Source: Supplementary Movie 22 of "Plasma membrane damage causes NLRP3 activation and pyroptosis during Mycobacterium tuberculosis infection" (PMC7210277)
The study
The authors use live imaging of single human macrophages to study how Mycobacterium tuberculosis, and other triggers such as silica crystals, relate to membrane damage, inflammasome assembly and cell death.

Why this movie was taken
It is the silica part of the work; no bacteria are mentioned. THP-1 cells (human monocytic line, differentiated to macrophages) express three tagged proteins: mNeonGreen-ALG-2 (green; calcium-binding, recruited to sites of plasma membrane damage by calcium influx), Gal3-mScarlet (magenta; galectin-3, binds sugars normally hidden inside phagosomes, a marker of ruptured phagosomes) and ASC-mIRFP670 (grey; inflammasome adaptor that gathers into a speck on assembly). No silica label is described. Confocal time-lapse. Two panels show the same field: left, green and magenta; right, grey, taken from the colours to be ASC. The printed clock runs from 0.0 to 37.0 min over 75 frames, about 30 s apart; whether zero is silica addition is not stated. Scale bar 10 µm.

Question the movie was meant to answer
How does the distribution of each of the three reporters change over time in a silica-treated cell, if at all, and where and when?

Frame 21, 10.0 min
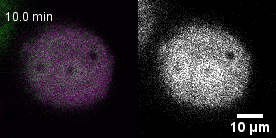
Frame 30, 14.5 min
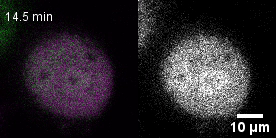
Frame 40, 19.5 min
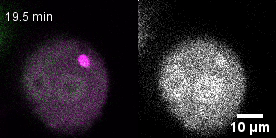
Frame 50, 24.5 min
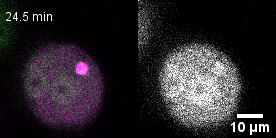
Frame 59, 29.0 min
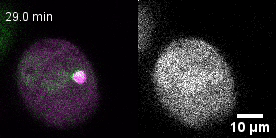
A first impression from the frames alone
ALG-2 reaches the torn phagosome about 3.5 min after galectin-3, then ebbs and returns. Seen: galectin-3 fills the body by 16.5 min and stays steady. ALG-2 is nearly level with cytoplasm until 19.5 min, brightens in one 30 s step at 20.0 min, ebbs by about 25 min and rises again from 26.0 min. Known: ALG-2 binds membrane targets when calcium rises, and it can recruit ESCRT-III. A hole that passes galectin-3 should release luminal calcium at once, so the lag is not explained by a simple tear. Inference: the calcium may come from a later source, such as fusing lysosomes, ER or nearby plasma membrane. The ebb could be incomplete repair.

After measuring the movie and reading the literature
Repair protein arrives minutes after silica phagosome tears
In one silica-treated macrophage the phagosome tears first, and the calcium-driven repair protein ALG-2 gathers there in a jump 3.5 minutes later, partly fades and returns more strongly; the order is what the source paper reports, while the cause of the fading was not tested.

The decisive tests are absent: this cell has no calcium dye, z-stack or TIRF, so cause is inferred and only timing is seen, in one phagosome.

The timing is real. The dark vacuole is still dim at 16.0 min and bright with galectin-3 at 16.5 min. At 20.0 min ALG-2 jumps in one frame, integrated excess 1909 to 10438, with a halo beyond the galectin body. The same measurement at 60 other cytoplasmic places stays far lower (36.5 against a maximum of 10.9). ALG-2 falls from 14276 at 23.0 min to 4164 at 25.0, then reaches 17007 at 26.5. The ebb is partial, since the site remains above every placebo place. Body area and ASC do not follow, so focus is not the cause.

Two measurements weaken a simple story. Before the jump a small green excess creeps upward, mostly within placebo range, so the lag may not be wholly silent. And the first ALG-2 cup faces the cell interior, about 6 µm from the visible edge, so any plasma membrane site would be above or below the slice.

The reader's premise, that a galectin-passing hole should release enough calcium at once, is not supported by the source. In Mtb-infected cells, calcium rose with ALG-2 events and not with galectin-3 events (Fig. 6e). The authors propose two lesions: phagosome first, then plasma membrane from inside, for Mtb and silica. Fig. 8b is this cell in that order. The order holds in 3 of 5 other movies, one of them silica, with lags from about 2 to 14 min; Movie 14 is a counter-case. Cell-wide ALG-2 redistribution at the jump fits a calcium rise, by inference.

Endomembrane recruitment remains a live rival. ALG-2 coincides with galectin-3 on damaged lysosomes elsewhere (PMC9436306), and in photodamaged cells of Movie 25 ALG-2 contrast rises slowly, though without the silica-like jump.

What is left is the ebb and return, which Fig. 8b does not sample. It was not clearly repeated in any of 5 other movies. Repeated calcium rises limited by ALG-2/ESCRT repair are known with candidalysin (PMC8755444), so a second wound is plausible, but calcium decay without repair is equally open. The headline is ordinary and in the source paper; the remainder is a single-case detail. Calcium imaging with z-stacks, with and without external calcium, would decide.

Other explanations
1. ALG-2 on the phagosome or neighbouring endomembranes, fed by lysosomal or ER calcium (about 25%). For: inward cup, green extension toward the nucleus at 27.5-31 min, ALG-2 on Gal-3-positive LLOMe-damaged lysosomes in fixed cells (PMC9436306), slow ALG-2 rise in Movie 25. Against: no calcium rise at Gal-3 events in Mtb-infected cells.
2. Weak ALG-2 from the start or outside the slice (about 10%). For: creeping pre-step excess. Untested in z; this is the first reader's own refutation test.
3. Focus, drift or bleed-through for the step and ebb (under 5%). Placebo sites, Gal-3 area and ASC do not follow.
4. Ebb as calcium decay without membrane repair: as likely as repair; untested.

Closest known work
PMC7210277 (source, opened): nearest; same cell, same order and an explanation for the lag. Left over: the time course of onset, partial ebb and return in this one phagosome, and the inward cup.
PMC8755444 (opened): candidalysin gives repeated short calcium rises; ALG-2/ALIX/ESCRT-III repair limits them; cites oscillatory recruitment of repair machinery with a bacterial toxin. Same wound-repair-rewound logic; epithelial cells, no silica or Gal-3 phagosome.
PMC9436306 (opened): ALG-2, ALIX, TSG101 with Gal-3 on LLOMe-damaged lysosomes, fixed at 15 min; no order.
PMC6282207 (opened): CHMP4A at silica particles at 15 min; no live ALG-2/Gal-3 timing.
PMC10907313 (abstract only): ALG-2 at PM, lysosomes and ER exit sites.

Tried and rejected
Vacuole tracking before frame 34 in checks failed and was replaced in a check. Focus loss as cause of the ebb: rejected. Gal-3 plateau: not measurable, saturated. Complete ebb: rejected, it is partial. Second 3.5 min lag at the lower margin: tentative only. ALG-2 facing the visible plasma membrane: measured and not seen. Photodamage as a fully ALG-2-negative control: weakened by the slow rise in Movie 25. Ebb and return as a general feature: not established.

